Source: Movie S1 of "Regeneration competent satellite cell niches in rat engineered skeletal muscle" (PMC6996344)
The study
The authors build engineered skeletal muscle (ESM) from primary cells of adult rat hind limb muscle, mixed with collagen type 1 and Matrigel and cast in circular molds (inner/outer diameter 4/8 mm). They study its structure, its function, its satellite cells (muscle stem cells) and its response to injury and drugs.

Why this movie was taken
It is part of the basic description of the uninjured tissue. It shows one whole ESM on culture day 12: about 5 days of condensation in the mold, then 7 days under load on a holder. Here it is off the holder, floating freely in Tyrode's solution (a physiological salt solution). Single macroscopic view: the ESM is the pale ring on a dark background. No fluorescent marker or stain is mentioned, and no drug or electrical stimulation is described for this movie. No clock or scale bar is visible in the frames supplied; frame interval and playback speed are not stated.

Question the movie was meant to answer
Does the unattached tissue ring move or change shape, and if so, where in the ring and with what pattern over time?

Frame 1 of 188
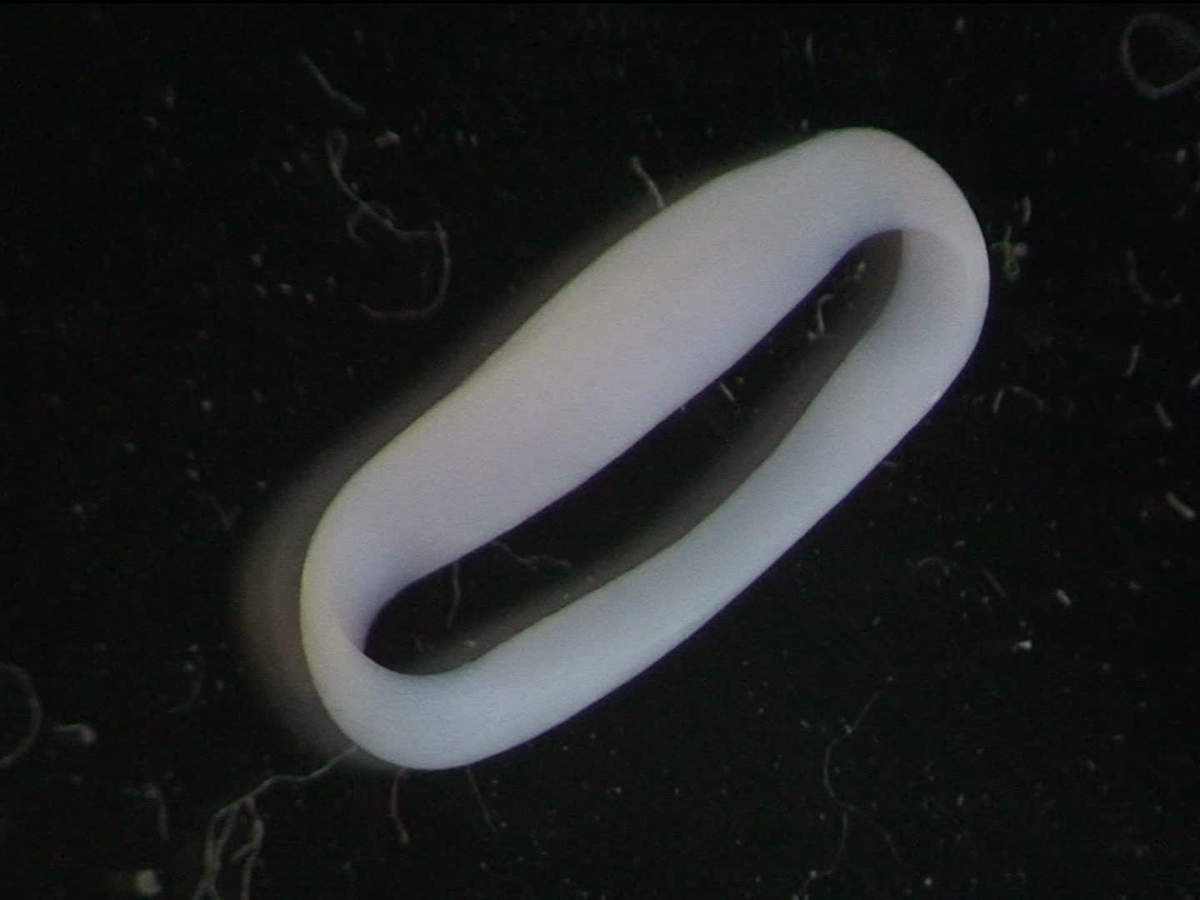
This ring is engineered muscle: adult rat muscle cells that have compacted a collagen and Matrigel gel into a solid tissue. In such cultures, myoblasts fuse into multinucleated myotubes, fibroblast-like cells pull the matrix tight, and some satellite cells persist as a reserve. Load on a holder typically lines the myotubes up along the direction of stretch, here probably around the ring.

A myotube contracts when its membrane depolarizes, the sarcoplasmic reticulum releases calcium, and myosin pulls on actin. Cultured myotubes have no motor nerve, but they can fire spontaneously, and Tyrode's solution supplies the ions they need. With the holder gone, the tissue has no fixed ends to pull against, so shortening should appear as bending or twitching of the ring itself. The movie asks whether this happens, and whether the ring acts as one unit or in separate patches.

For now, the tissue keeps the stretched shape of its days under load: two long arms joined by rounded ends, instead of the circle it was cast as. Its smooth, unbroken, opaque surface fits thorough compaction. One arm looks broader, perhaps because the band is tilted or unevenly thick. Individual myotubes are not resolved, and a single frame cannot tell rest from contraction.

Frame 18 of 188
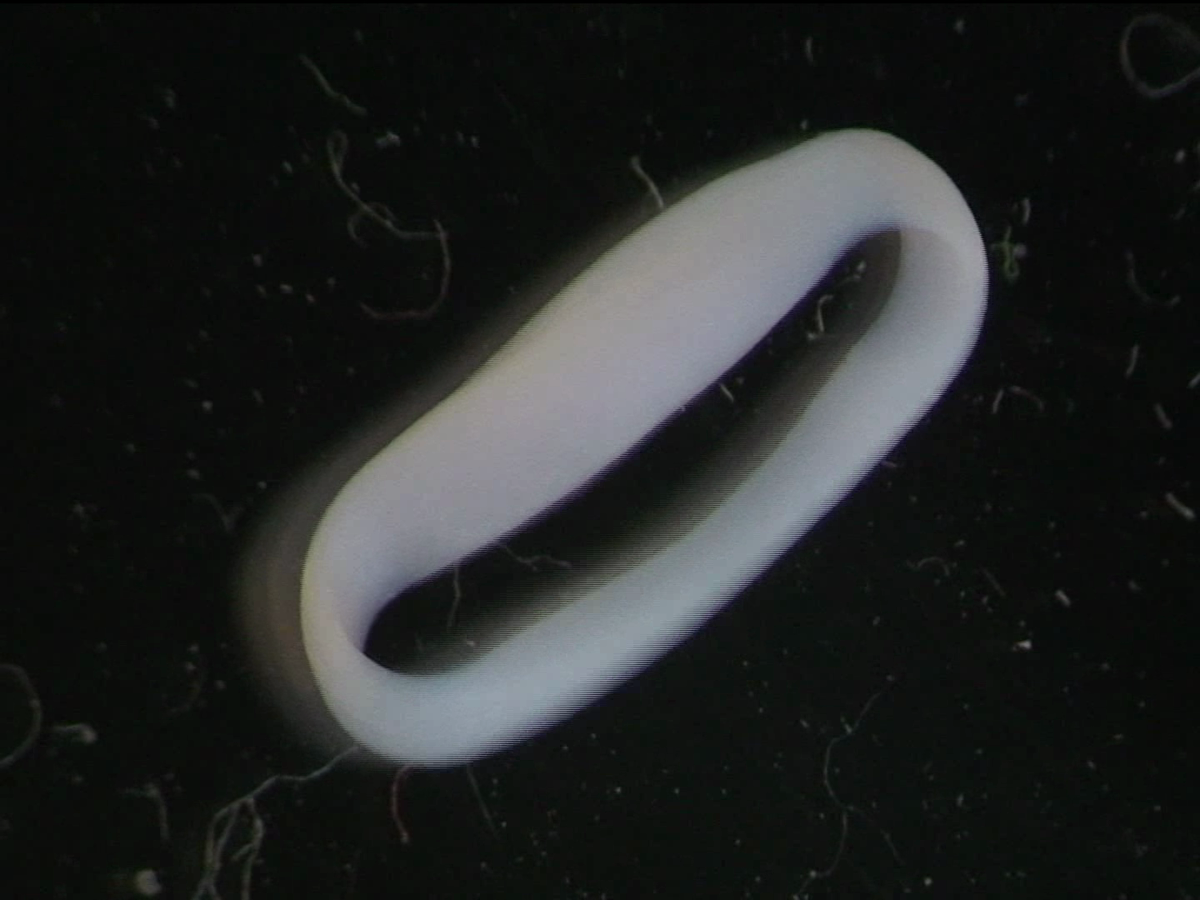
The muscle ring now makes its first clear movement, and it is abrupt. The movie opens on one held image (frames 1 to 11), so rest is really shown only at frames 12 to 17, when the outline barely shifts. At frame 18 the narrower arm moves toward the opening, narrowing it by about a tenth, and its inner contour straightens, while the rounded ends barely move. Its edges split into fine comb-like lines, which in interlaced video means the tissue moved between two half-images taken a fraction of a frame apart. The surrounding debris stays in place at this step, so the camera did not shake.

This speed fits a twitch: myotubes depolarize, release stored calcium and shorten together. Slow pulling by fibroblast-like cells or recoil of the matrix after unloading would be more gradual. The broad arm's inner edge also shows faint splitting, so the narrow arm may be the source, or it may simply bend most easily when force passes around the ring. With no stimulation described, firing is probably spontaneous, but one movement cannot exclude a disturbance of the bath.

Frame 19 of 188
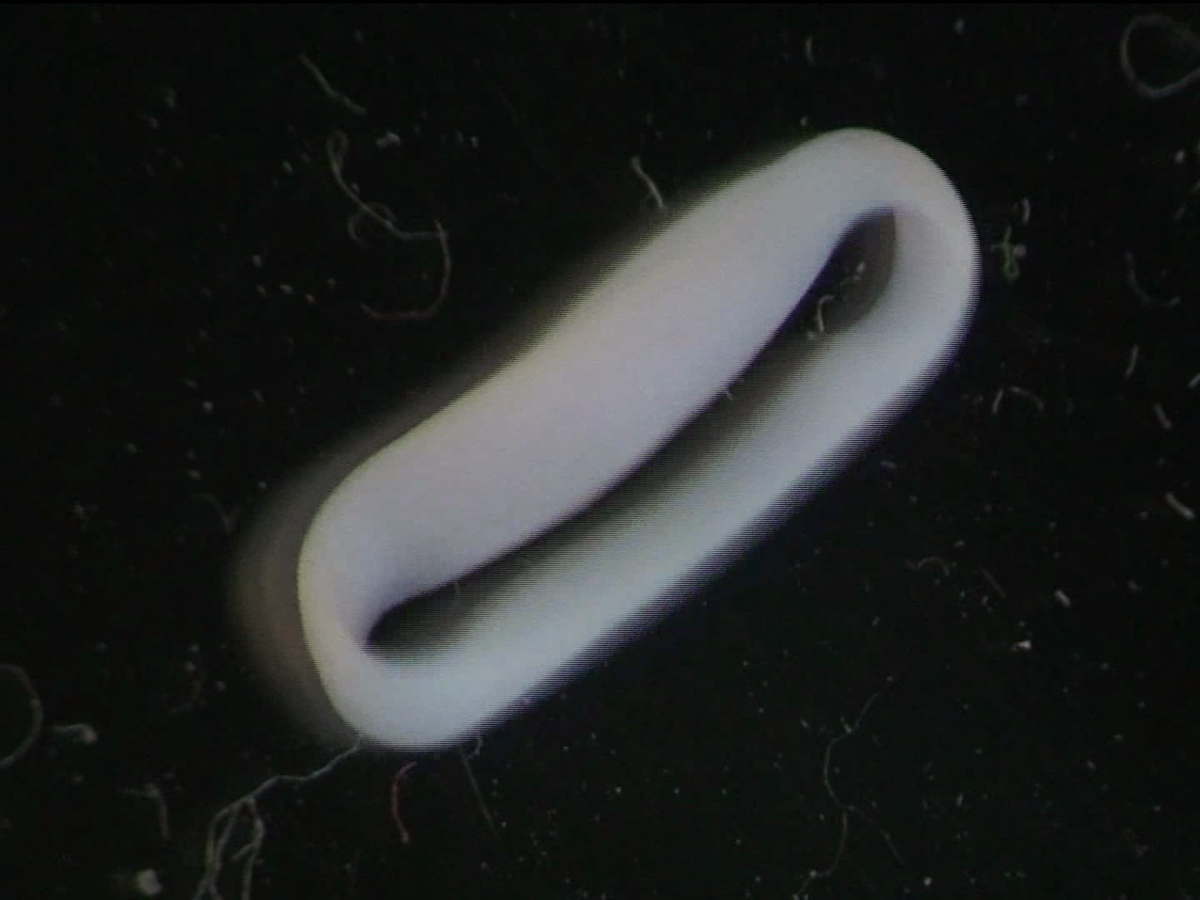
The ring is still contracting, and the movement now involves both long arms. Within a single frame the narrow arm swings well into the opening and its outer contour flattens. The broad arm, nearly still before, bows inward too, with a shallow dip on its outer side and a bulge on its inner side. The arms converge and the opening narrows sharply, while the rounded ends draw in only a little. Interlace splitting is stronger than at frame 18, so the tissue is moving faster and shortening has probably not yet peaked.

Opposite arms moving toward each other is hard to explain by a bath current, which would mostly carry the ring along, so active contraction is now the better reading. If the myotubes run around the ring, their shortening would pull the bowed narrow arm straight. Many myotubes probably fire close together, but the broad arm could be contracting or simply being bent by force passed through the shared collagen matrix.

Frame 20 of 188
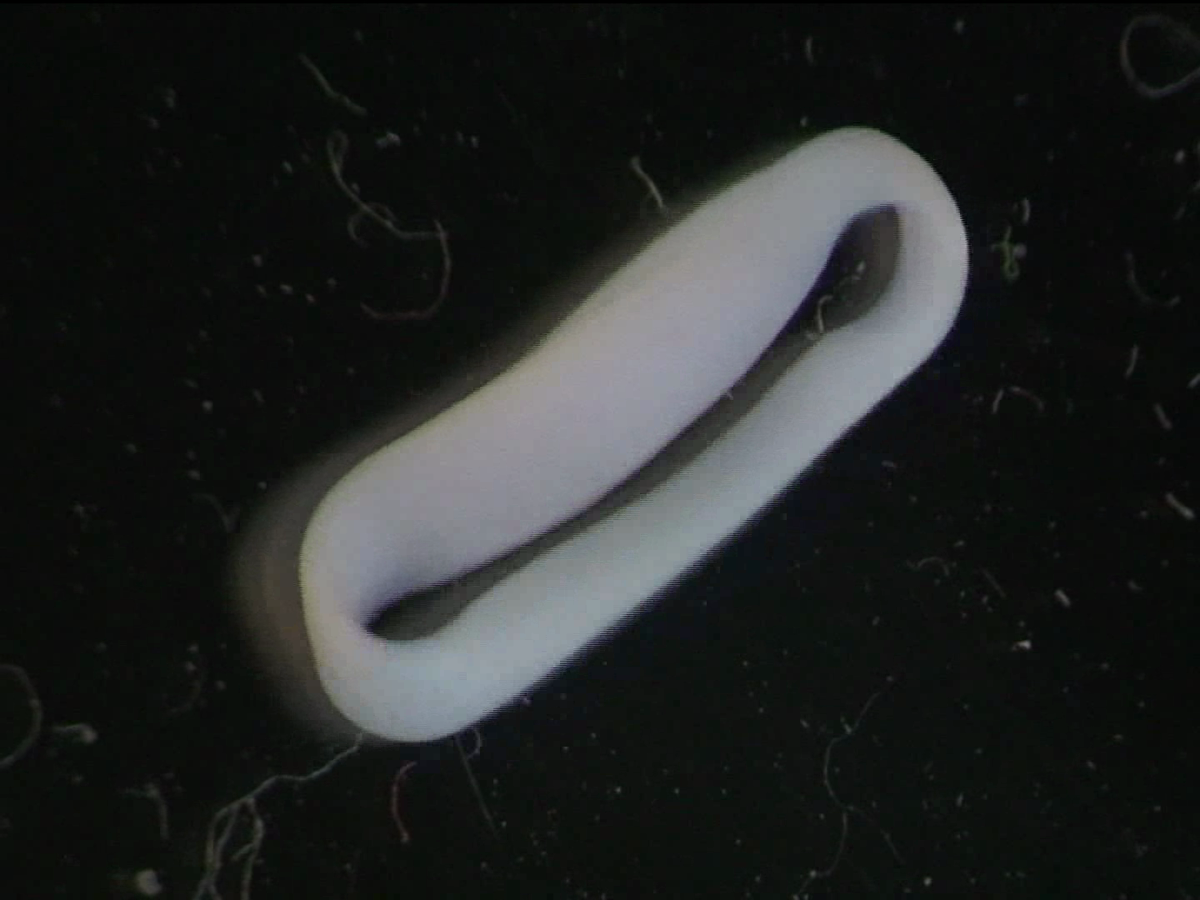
The muscle ring is nearing the peak of its contraction, and both arms are slowing together. The opening is now under a quarter of its resting width, a slit along its middle, and the ring's outline is about 3% shorter in length. Each arm had already made roughly three-quarters or more of its inward travel by frame 19 and adds the remainder now, so neither clearly stops first; the narrow arm simply travels about twice as far. The far weaker interlace splitting along its edges fits this slowing, and the rounded ends draw in as well.

This slowing is what I would expect as cross-bridge force comes into balance with the stretched, bent collagen matrix and as pumps return calcium to the sarcoplasmic reticulum, though neither is visible here.

The narrow arm's inner contour bulges into the opening, but it already did so at rest, so the bulge alone does not show stronger shortening on the inner side. A loop that shortens must lose either width or length, and this elongated one loses mostly width at first, perhaps because long, gently curved arms bend more easily than its tight ends. The ring twitches as a connected unit, with unequal excursions in its two arms.

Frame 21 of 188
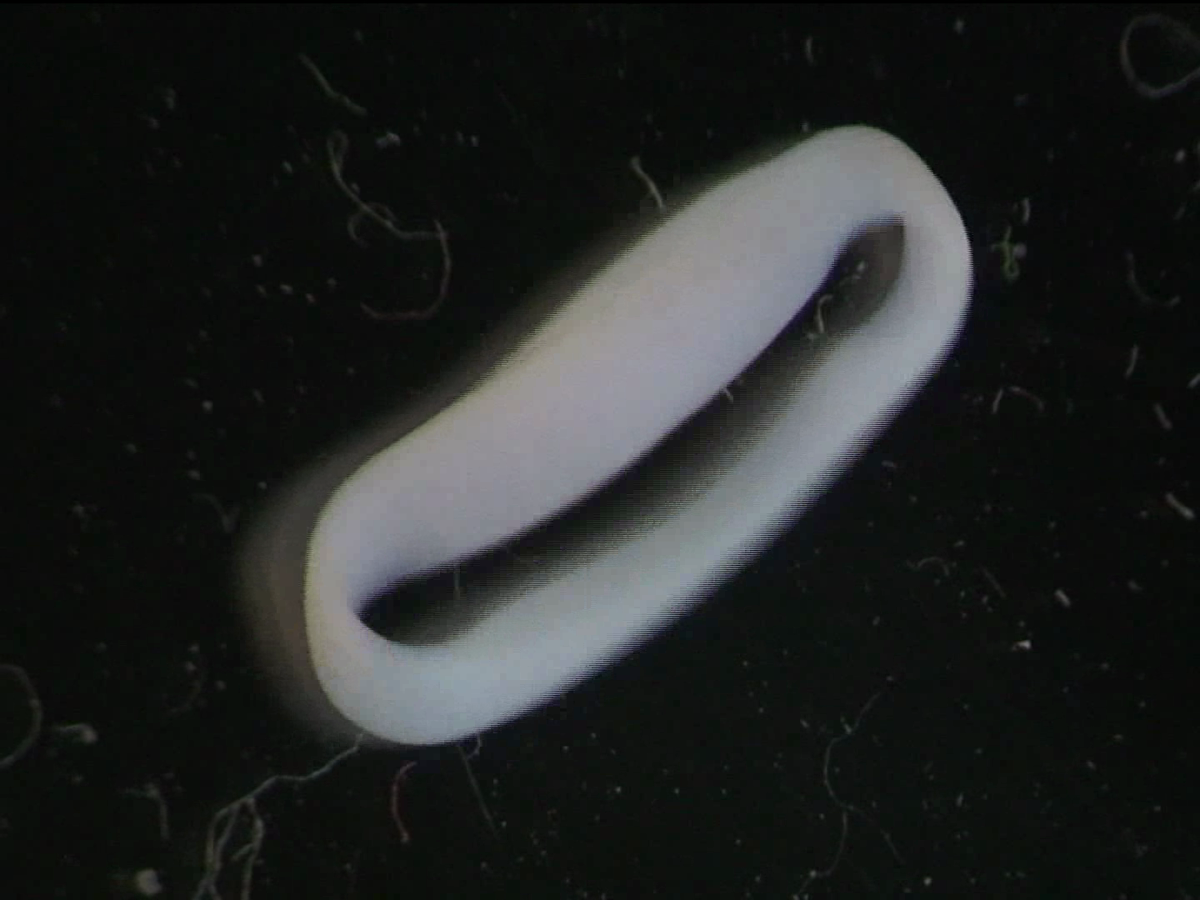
The arms of the muscle ring spring apart, but the tissue itself has hardly begun to lengthen. The narrow arm swings back outward, with strong interlace splitting along its edges, and the opening about doubles; the broad arm recoils roughly half as far and its outer dip becomes shallower. Meanwhile the rounded end nearest that dip has not moved back out, and the opposite end still draws inward, so the ring keeps getting shorter end to end. Its outline retains about four-fifths of its shortening.

The narrow arm's outer contour now bows out more than it did at rest. A loop that is still short and whose ends are coming together must spread at its sides, so much of this reopening is probably a change of shape, driven by elastic energy in the bent collagen matrix, while many myotubes still hold tension. Myotubes in the arms could also be relaxing before those near the ends. A tilt of the floating ring might hide some length, so this division remains a guess.

The arms closed and reopened with almost no plateau, but that does not time the muscle force: the closing of the slit peaked at or close to frame 20, and shortening of the whole loop outlasts it. The source of the twitch remains open.

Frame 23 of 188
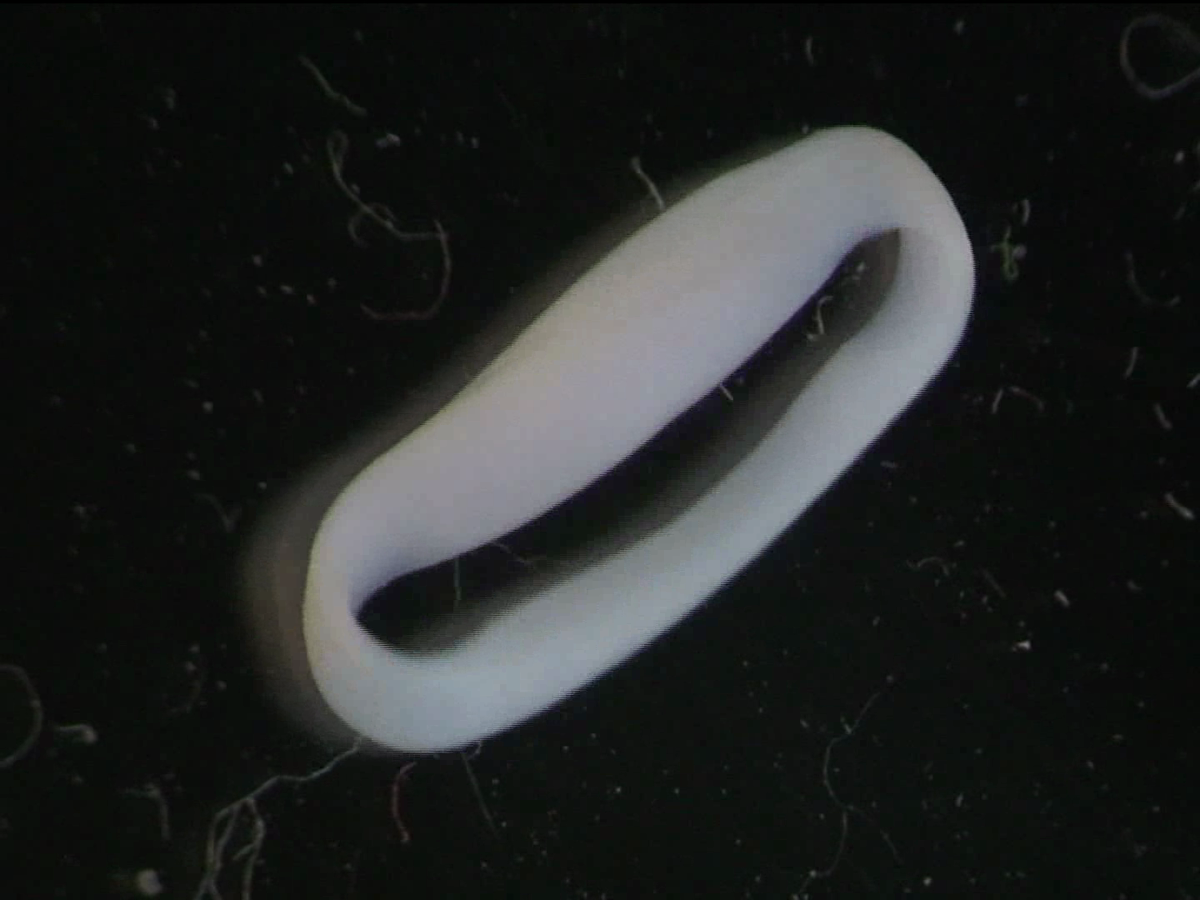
The muscle ring is relaxing, but slowly and only partway. Both arms go on separating at frames 22 and 23, in shrinking steps, and the broad arm's outer dip becomes shallower. The rounded ends, which finished drawing in at about frame 22, begin to ease apart. The opening has regained about three-quarters of its resting width, yet the outline keeps roughly two-thirds of its shortening, so the arms have recovered further than the loop as a whole.

Some cross-bridge force therefore probably persists. Myotubes that fired later or clear calcium more slowly could hold the tissue, and fluid drag on a soft ring plus slow rearrangement of the matrix would also brake its return. A weak extra burst is possible, but neither arm moves back inward, so nothing here requires one.

The pattern is a fast shortening followed by a slower, uneven release. Nothing shows a fused tetanus.

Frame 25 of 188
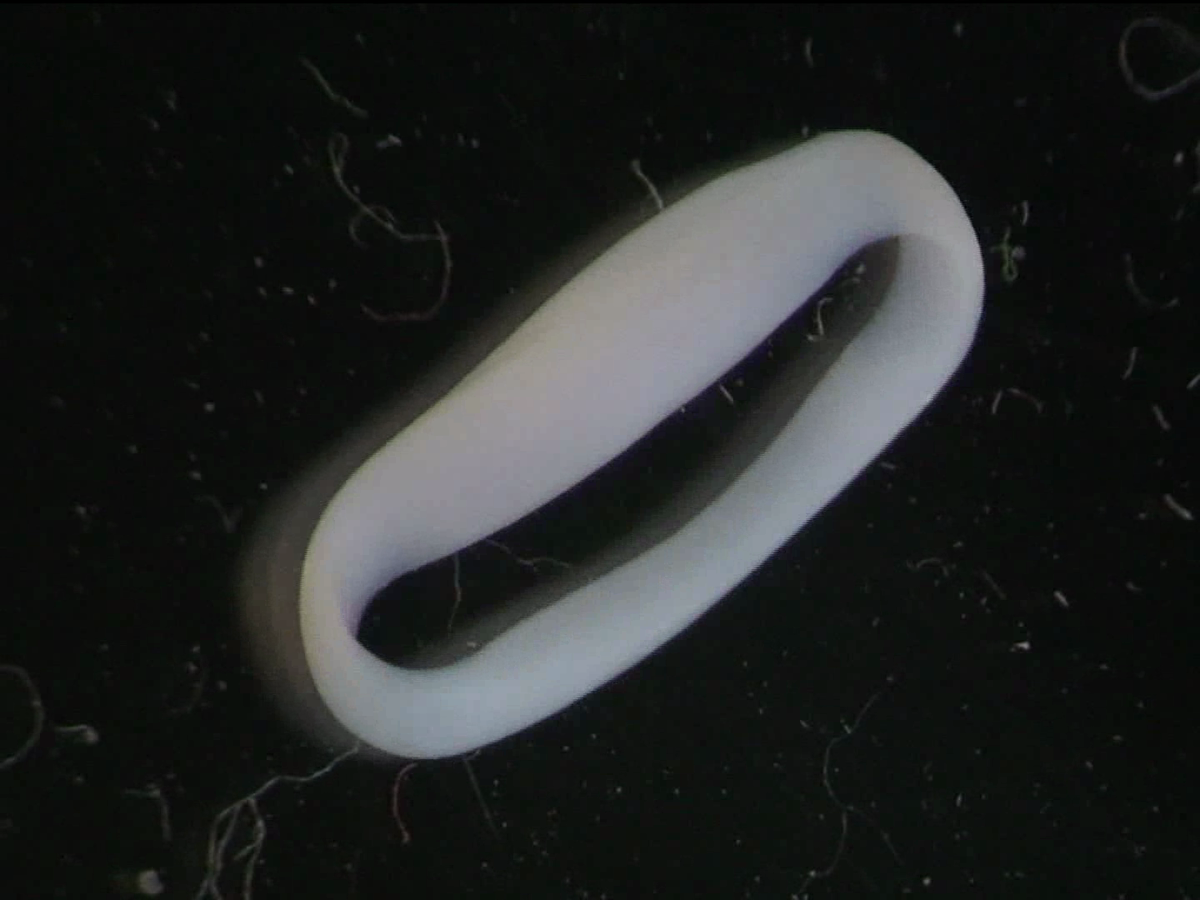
The muscle ring now releases most of its remaining shortening. Between frames 23 and 24 the arms separate in a larger step than the one before, and both rounded ends slide outward; by frame 25 the steps shrink again. The opening returns to more than nine-tenths of its resting width, and the outline to within about half a percent of its resting length. Interlace splitting stays weaker than during the fast swing at frame 21.

Here width and length recover together, so tension around the ring is probably falling: cross-bridges detach as calcium is pumped back into the sarcoplasmic reticulum, and the strained matrix stretches the myotubes out again. The narrow arm thins slightly midway, as expected when tissue lengthens at constant volume, though a tilt could mimic this.

Drag and viscous matrix alone should give an ever slower return. The speed-up after the slow step at frame 23 therefore suggests that some myotubes held force for a moment and then let go. The narrow arm's inward bulge is no sign of unfinished relaxation, because it was there at the start.

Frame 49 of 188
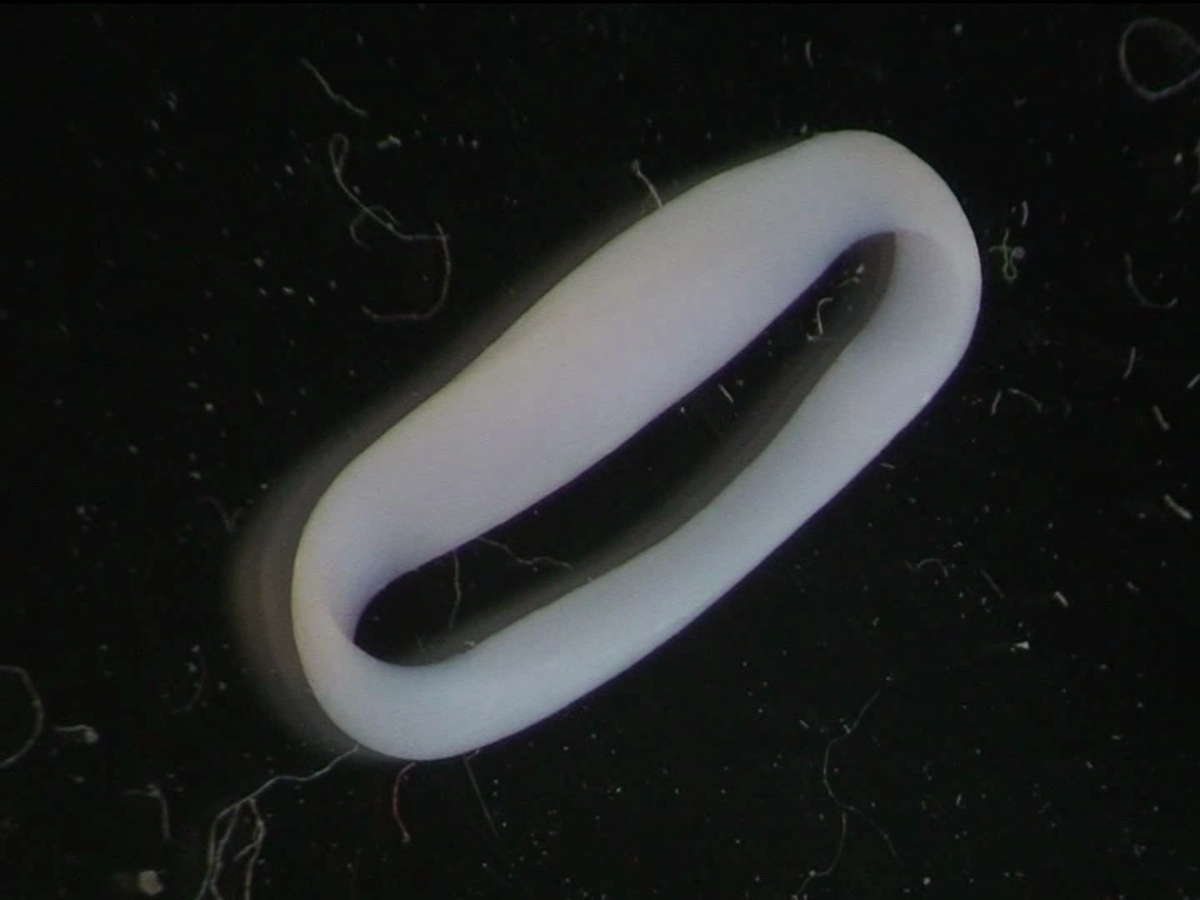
The muscle ring has gone nearly quiet: its remaining relaxation slows almost to a standstill and no second large contraction appears. The opening widens by a last few percent and the ring lengthens slightly. The end nearest the broad arm's dip creeps outward and the broad arm moves out with it, while the opposite end and the narrow arm shift a little the same way, so slow drift of the floating ring is mixed with the true recovery.

A decelerating creep without fast swings suggests that most cross-bridges have detached and the collagen matrix is recovering viscoelastically, with fluid and fibers slowly rearranging after the quick elastic recoil. Allowing for a small early change in magnification, the opening and outline come back to within about 1 to 2% of where they began, the narrow arm's inward bulge included. The matrix therefore works as the restoring spring in place of an opposing muscle, and the bulge belongs to the built shape of this ring.

The pause is much longer than the twitch itself, so spontaneous firing strong enough to close the ring, if that is the cause, is intermittent. One episode cannot establish a rhythm.

